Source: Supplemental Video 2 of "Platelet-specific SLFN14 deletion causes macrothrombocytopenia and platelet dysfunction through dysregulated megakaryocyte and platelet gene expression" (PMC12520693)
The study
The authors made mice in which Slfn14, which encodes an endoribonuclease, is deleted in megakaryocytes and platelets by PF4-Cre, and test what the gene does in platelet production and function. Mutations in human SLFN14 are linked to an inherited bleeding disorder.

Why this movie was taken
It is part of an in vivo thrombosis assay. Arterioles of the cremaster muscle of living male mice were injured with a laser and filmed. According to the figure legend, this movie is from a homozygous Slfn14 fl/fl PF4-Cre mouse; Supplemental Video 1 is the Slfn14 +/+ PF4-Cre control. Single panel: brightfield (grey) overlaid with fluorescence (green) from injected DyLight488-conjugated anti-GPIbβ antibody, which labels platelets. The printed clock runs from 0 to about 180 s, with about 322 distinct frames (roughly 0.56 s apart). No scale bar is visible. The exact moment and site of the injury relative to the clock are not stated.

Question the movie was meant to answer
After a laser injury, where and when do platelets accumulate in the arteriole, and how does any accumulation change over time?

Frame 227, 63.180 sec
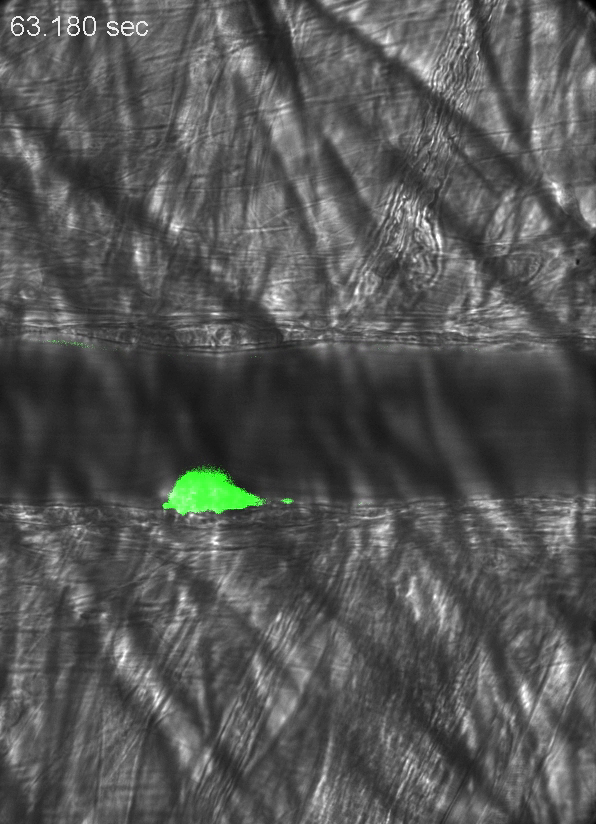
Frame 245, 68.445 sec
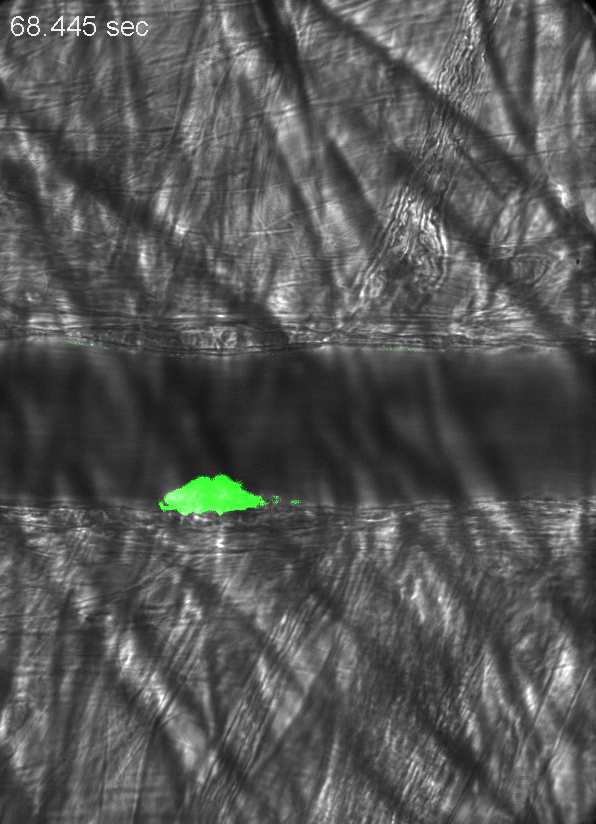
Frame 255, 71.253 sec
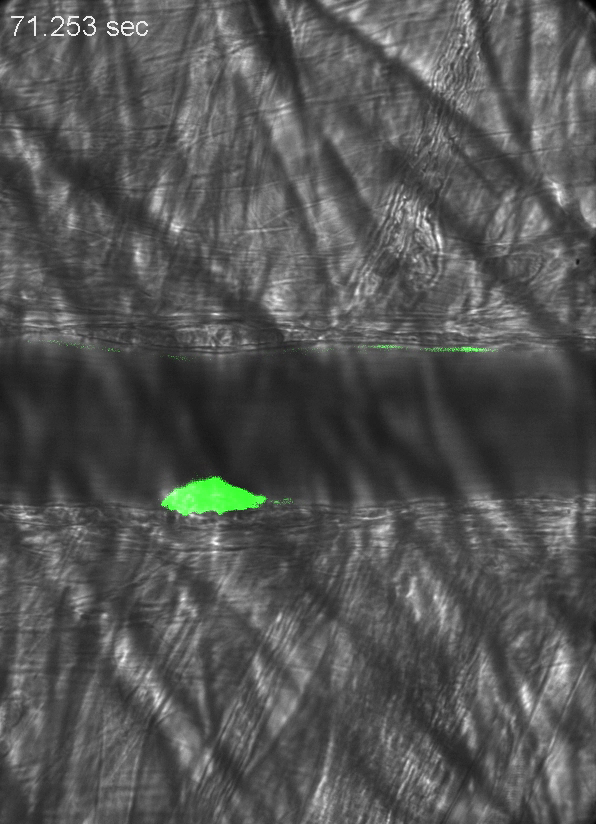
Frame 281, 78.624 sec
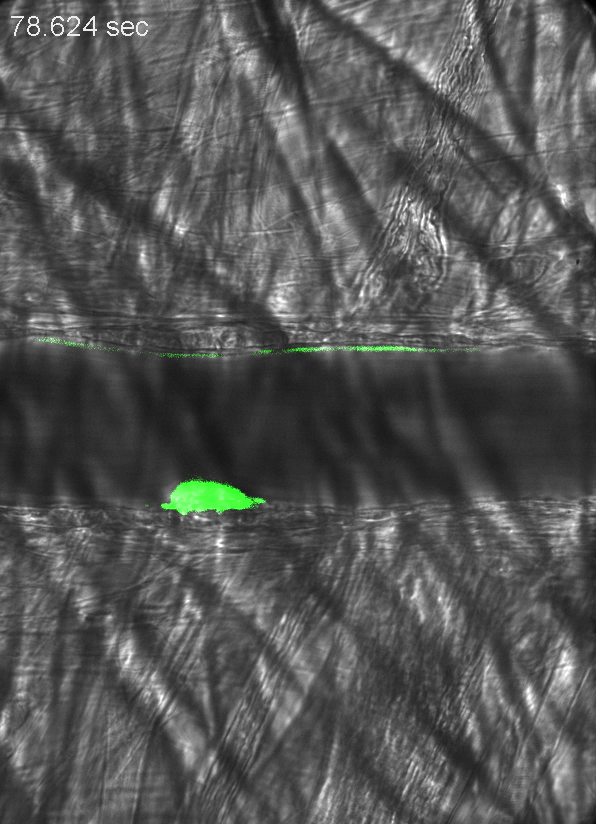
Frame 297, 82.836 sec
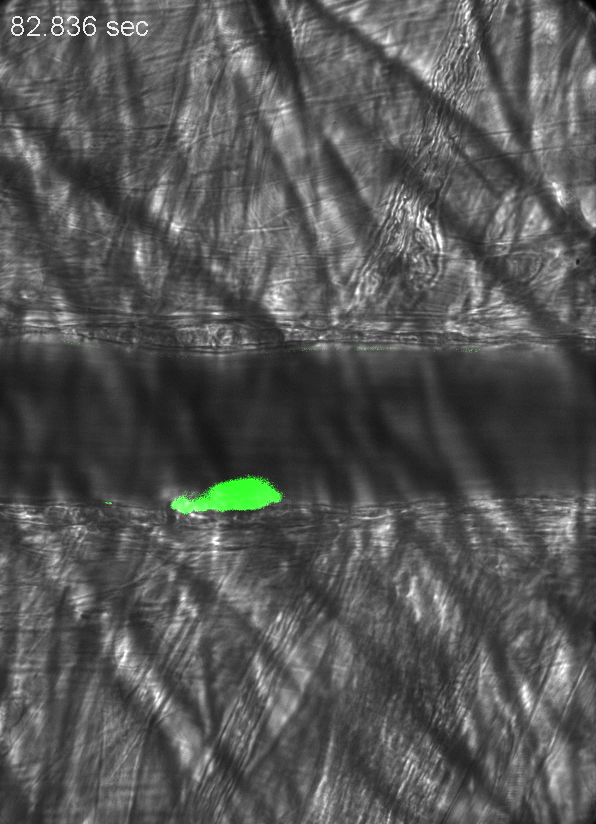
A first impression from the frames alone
Downstream sliding of the thrombus top precedes abrupt loss, while the wall layer stays. Seen: platelets stand as a raised lobe on the lee side at about 54.4 s, the crest overhangs the lee at 82.8 s, and it does so again at 158.3 s. Each time a large part is gone within about 0.4 to 0.7 s, and at 83.5 s a low layer still covers nearly the whole old base. Known: laser-injury thrombi have a loose shell and shed emboli, including in wild-type mice. Inference: links between platelets yield in a shear plane above the wall layer before wall attachments fail, so displacement may warn of loss. It need not depend on Slfn14.

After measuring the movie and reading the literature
Clot tops sometimes shift downstream before breaking
In two movies of clots in injured mouse arterioles, one from a Slfn14-knockout mouse and one from a control, the outer platelet mass had moved downstream in the last frame before 9 of 16 sizeable losses, but in most cases this may be the piece already leaving or newly arrived platelets, not a warning.

What cannot be tested comes first: these movies have no core or fibrin marker, the platelet overlay is clipped, and frames are 0.35-0.70 s apart. A shear plane, and whether platelet-platelet links fail before wall attachments, remain inference. The claim that displacement warns better than height was tested and is not supported.

A laser-injured arteriole grows a platelet thrombus that sheds pieces. The first reader proposed that its top slides downstream before each loss while a wall layer stays. Of the three named events, one fits well. From 80.0 to 82.8 s the crest moves about 40 px downstream and the upstream shoulder empties; by 83.5 s, 81% of the material above the wall layer is gone and a low layer remains. At 54.4 s only a lee lobe comes and goes. At 158.3 s a lobe leans downstream, but most of the layer beneath goes with it.

I then counted every loss above 20% of the upper area: eight in the mutant movie and eight in the control. The upper mass had shifted more than 10 px downstream before 9 of 16, five mutant and four control. The pattern therefore does not need Slfn14 loss. Shift is associated with loss in the next frame (AUC 0.87 and 0.73), also after matching for size. But only 3 of 16 were already shifted one frame earlier, so in most cases I probably see the embolus leaving.

Is the shift a slide? In 3 of 16 events (main 82.8 and 95.5 s, control 14.7 s) height lost upstream roughly matches height gained in the lee. In several others the lee gains far more than upstream loses, and at 64.9 s a lobe simply appears there, which favours capture or a passing clump. At control 19.7 s the upstream part was just being lost. Drag on a weakly held outer mass is my preferred account for the three balanced events (about 65%), not for all losses (about 35%). A low layer persisted in 16 of 16, but the test is weak.

The source paper reports that platelets 'embolized continuously', shows stills and averaged curves, and a graphical abstract with decreased stability; its supplement is silent on the assay. Simulations already expect downstream shell deformation and bond stretching before embolization, and intravital work cites an earlier yield-point analysis I could not open. This is a modest new case of a known kind. A blind test on the authors' 31-32 injuries per genotype, with faster imaging, could settle whether displacement gives any warning.

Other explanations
1. Capture of a clump in the lee, or a clump passing through, which then leaves. About 35% as the main account across events. For: lee gain well above upstream loss at main 64.9, 80.7, 157.2 and control 22.1, 27.4, 38.3 s; lee lobe appearing at 64.9 s. Against: the three near-balanced events.

2. The displaced frame is the embolus already departing, not a precursor. About 60% for typical events; compatible with the drag account. For: only 3 of 16 were shifted one frame earlier; AUC falls to 0.69 and 0.57 at lag one. Against: creep before 82.8 s, and at control 18.6-19.7 s, although mass was already being lost there.

3. Shift merely tracks thrombus state. About 20% for the statistical association. For: low height does nearly as well (AUC 0.80 main, 0.70 control; difference CI -0.07..0.19 and -0.39..0.46), and plain centroid position does as well in main (0.90 vs 0.87). At a >30% loss cut, falling height does better than shift in main (0.96 vs 0.88). Against: size-matched permutation, and position is uninformative in the control (0.52).

4. Artefact (drift, duplicate frames, threshold). Under 5% for the large events: registered, clock advances, label thresholds 40/80/120 keep the association, though it fades at the highest layer cut in main (AUC 0.66-0.72; p 0.014-0.128).

5. Requires Slfn14 loss. Under 5%: control 4 of 8.

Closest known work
NEAREST OPENED: PMC10771506 (keyword passages). Mouse cremaster laser-injury clots, wild type and diYF, with core and shell outlined over time. Treats stretching/deformation as slower and embolization as an abrupt volume change, and cites Kadri et al. 2019 for using clot geometry to find the yield point where large deformation and fragmentation begin. Same: injury model, deformation before fragmentation. Left over here: per-event counts of displacement before loss and a (weak) prediction test. Kadri 2019 was NOT opened and may already cover this.

PMC7224566 (passages): simulation; the shell deforms downstream more than the core, low-density parts can detach. Same mechanism, no in vivo test.

PMC10275038 (passages): simulation; embolization mainly from stretching and breaking of inter-platelet GVG (vWF-GPIb) bonds. Same idea; stenosis model.

PMC8745592 (passages): Syk inhibition strips aggregates to a platelet monolayer in vitro. Same retained surface layer; drug-driven, slow.

PMC5576334 (passages): loosely packed thrombi detach in DiYF mice; loose platelet-platelet bonds inferred. Carotid injury, no precursor motion.

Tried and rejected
Came out against the reading: (a) superiority over height is not shown, CI spans zero in both movies, and over area or upper size only against area in main (CI 0.01..0.34); (b) lead time is poor (3 of 16; lag AUC 0.69, 0.57); (c) matched redistribution in 3 of 16 only; (d) single-column crest is weaker in main (AUC 0.70); (e) association fades at the 22-px layer cut in main, and in the control it is weak (0.63-0.70) at low cuts where wall glow enters, so the control result rests on the first 40 s; (f) loss at 33.0 s had no shift (1 px) and goes with tail peeling; (g) an earlier claim of mine that shift beats height or area is withdrawn.

Texture tracking inside the lobe was not possible (clipping; no clear moving feature in a brightfield view). A genotype comparison was not attempted with one movie each. Events within a movie are few and not independent, and several cut-offs were tried without correction.

